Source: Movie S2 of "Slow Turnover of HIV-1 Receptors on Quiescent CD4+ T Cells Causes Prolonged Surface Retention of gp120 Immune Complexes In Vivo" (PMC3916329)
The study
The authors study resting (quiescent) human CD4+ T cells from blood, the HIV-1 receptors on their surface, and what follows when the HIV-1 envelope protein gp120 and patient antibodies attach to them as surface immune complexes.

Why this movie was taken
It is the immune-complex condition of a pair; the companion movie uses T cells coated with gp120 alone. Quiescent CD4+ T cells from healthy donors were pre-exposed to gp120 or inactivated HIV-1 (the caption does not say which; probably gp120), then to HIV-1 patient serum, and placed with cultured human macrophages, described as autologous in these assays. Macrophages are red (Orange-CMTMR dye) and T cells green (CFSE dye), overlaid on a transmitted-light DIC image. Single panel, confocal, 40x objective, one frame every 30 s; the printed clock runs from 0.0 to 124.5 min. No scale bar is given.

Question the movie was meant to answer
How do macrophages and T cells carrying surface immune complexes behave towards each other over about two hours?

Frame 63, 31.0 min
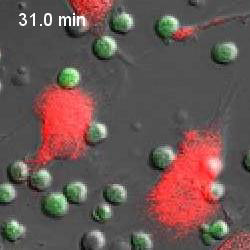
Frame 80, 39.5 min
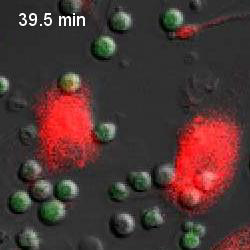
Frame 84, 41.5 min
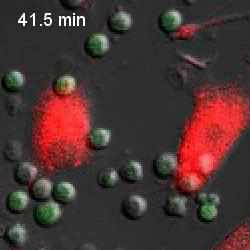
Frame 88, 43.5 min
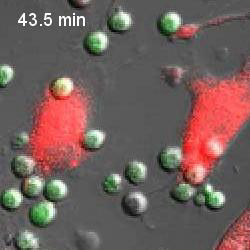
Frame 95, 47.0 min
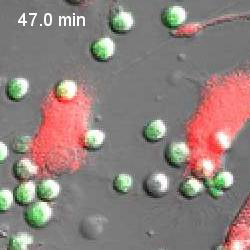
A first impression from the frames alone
Covered T cells lose CFSE over the whole cell, including the uncovered half, then regain it: the macrophage may slide under them and lift them onto its upper surface. Seen: the lower T cell's CFSE fades within a minute or two of coverage at about 31-32 min. The paler T cell looks almost CFSE-free around 53-56.5 min although only its contact side is under CMTMR, then is clearly CFSE-positive again by 60 min, while free T cells nearby keep theirs. Membrane passing over the top should dim only the overlapped part, and bleaching or lysis would not reverse. Inference: the lamella pushes beneath the T cell and raises it out of the confocal section, so apparent enclosure would be dorsal mounting rather than phagocytosis. The upper T cell, which turned glaring and blurred before it was covered, fits the same reading. Known: an optical section loses signal when a cell rises by a few micrometres. This would turn the ambiguous dimming into a height signal.

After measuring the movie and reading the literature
T cell dims wholly, reversibly, under macrophage edge
As a macrophage pressed against one antibody-coated T cell, the cell's green signal nearly vanished even where the macrophage did not overlap it and came back when the macrophage withdrew, as if the cell had been lifted out of the imaged slice, but its height was never measured.

The test that would settle this, the height of the T cell, cannot be made from a single optical slice. What can be asked is whether the green dye fades where no macrophage lies over it.

For one T cell it clearly does. The paler cell on the flank of the compact macrophage kept a strip free of red throughout. There CFSE went from 30.8 to 5.0 as the macrophage pressed in and to 55.3 after it withdrew, while a free T cell brightened. Its DIC image blurred and resharpened at the same time. Covering membrane cannot dim an uncovered strip, and leaked dye does not return. Rising out of the section is the simplest account; I put it at 0.6.

The count is thinner than the first reader's plural suggests. Eleven coverage onsets could be found. Whole-cell green fell below half, relative to free cells, in 6 of 6 on the compact macrophage and 0 of 5 on its left neighbour. Those six come from three episodes, and some tracks may be the same cell. Red-free pixels were measurable in five onsets: the paler cell lost and fully regained green; track 16 fell and partly returned, unconvincingly by eye; track 1 did not fall; track 7 fell without return; track 9 fell mildly. The lower cell began to fade before red reached it but regained only about a third, so dye loss is open. The upper cell also faded early and later regained signal.

Several results cut against me. The field dims together at frames 70-85, and DIC brightness steps near frames 102-105. The late pair of events falls in bright, clipped frames. Covered cells show no hole in the red, 7 of 7 tracks, but this test has no positive control, and an earlier partial hole in the lower cell vanished with matched pixels. I withdraw it as evidence.

In the gp120-only movie one T cell fades and partly recovers beside a macrophage process, and others lose dye for good. So immune complexes are not required.

Wedging underneath, pulling up the flank and enclosure in a raised cup are not separated here. 'Mounting rather than phagocytosis' is untested; fixed images in the paper show green within red later. The passages read do not mention the fading; Figs S5 and S6 could not be opened. The nearest known result is lifting of bacteria by a lamellipodium pushed beneath them. What remains is a lead from one clear cell, for z-stacks to test.

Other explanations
(1) Pull or tilt up the macrophage flank in a side cup, no lamella beneath: part of the 0.6, about 0.3; nothing here separates it from a wedge.
(2) Focus or gain drift: all T cells dim at frames 70-85 as DIC background drops, and background also steps at 102-105. Not the sole cause at 63-68 or 100-107 because free cells kept signal. About 0.15.
(3) Dye leakage or lysis: excluded for the paler cell by return above its start; open for the lower cell, which regained only a third, and for track 7; S1 shows abrupt lasting dye loss. About 0.1 overall, 0.3 for the lower cell.
(4) Screening by overlying membrane: contradicted in the paler cell by red-free pixels; may explain the milder left-macrophage losses. 0.05 for the paler cell.
(5) Clipping and chroma compression of the overlay: could distort bright DIC halves and the frame 144-149 events; the paler cell was measured in unsaturated shadow pixels. About 0.1.

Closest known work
Nearest, opened by passages: PMC3791455. Macrophages push a lamellipodium underneath surface-bound E. coli, lift them and then engulf them, shown by IRM and confocal cross-sections. Same: lift before uptake. Differs: bacteria, opsonin-independent, direct evidence. What is left as new here is only a possible reversible lift of a whole antibody-coated T cell, from one clear cell and an indirect signal.
PMC4622648 (opened by passages): single macrophages engulf several antibody-coated tumour cells in minutes; no lifting in the passages read.
PMC3022012 (opened by passages): live macrophage contact with rituximab-coated B cells, trogocytosis; no lifting in the passages read.
Seen in search only, not opened: PMC13720194, PMC13111440.

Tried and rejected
DIC fine-texture ratio did not separate suspected raised cells from free ones. Hole test: no positive control, and its partial-hole result for the lower cell was not reproduced with matched pixel selection. Upper-cell hole ratios had too few unsaturated pixels. Automatic minima mixed in global gain changes. The onset test missed the visible S1 event. One free reference by the red tail was unstable.

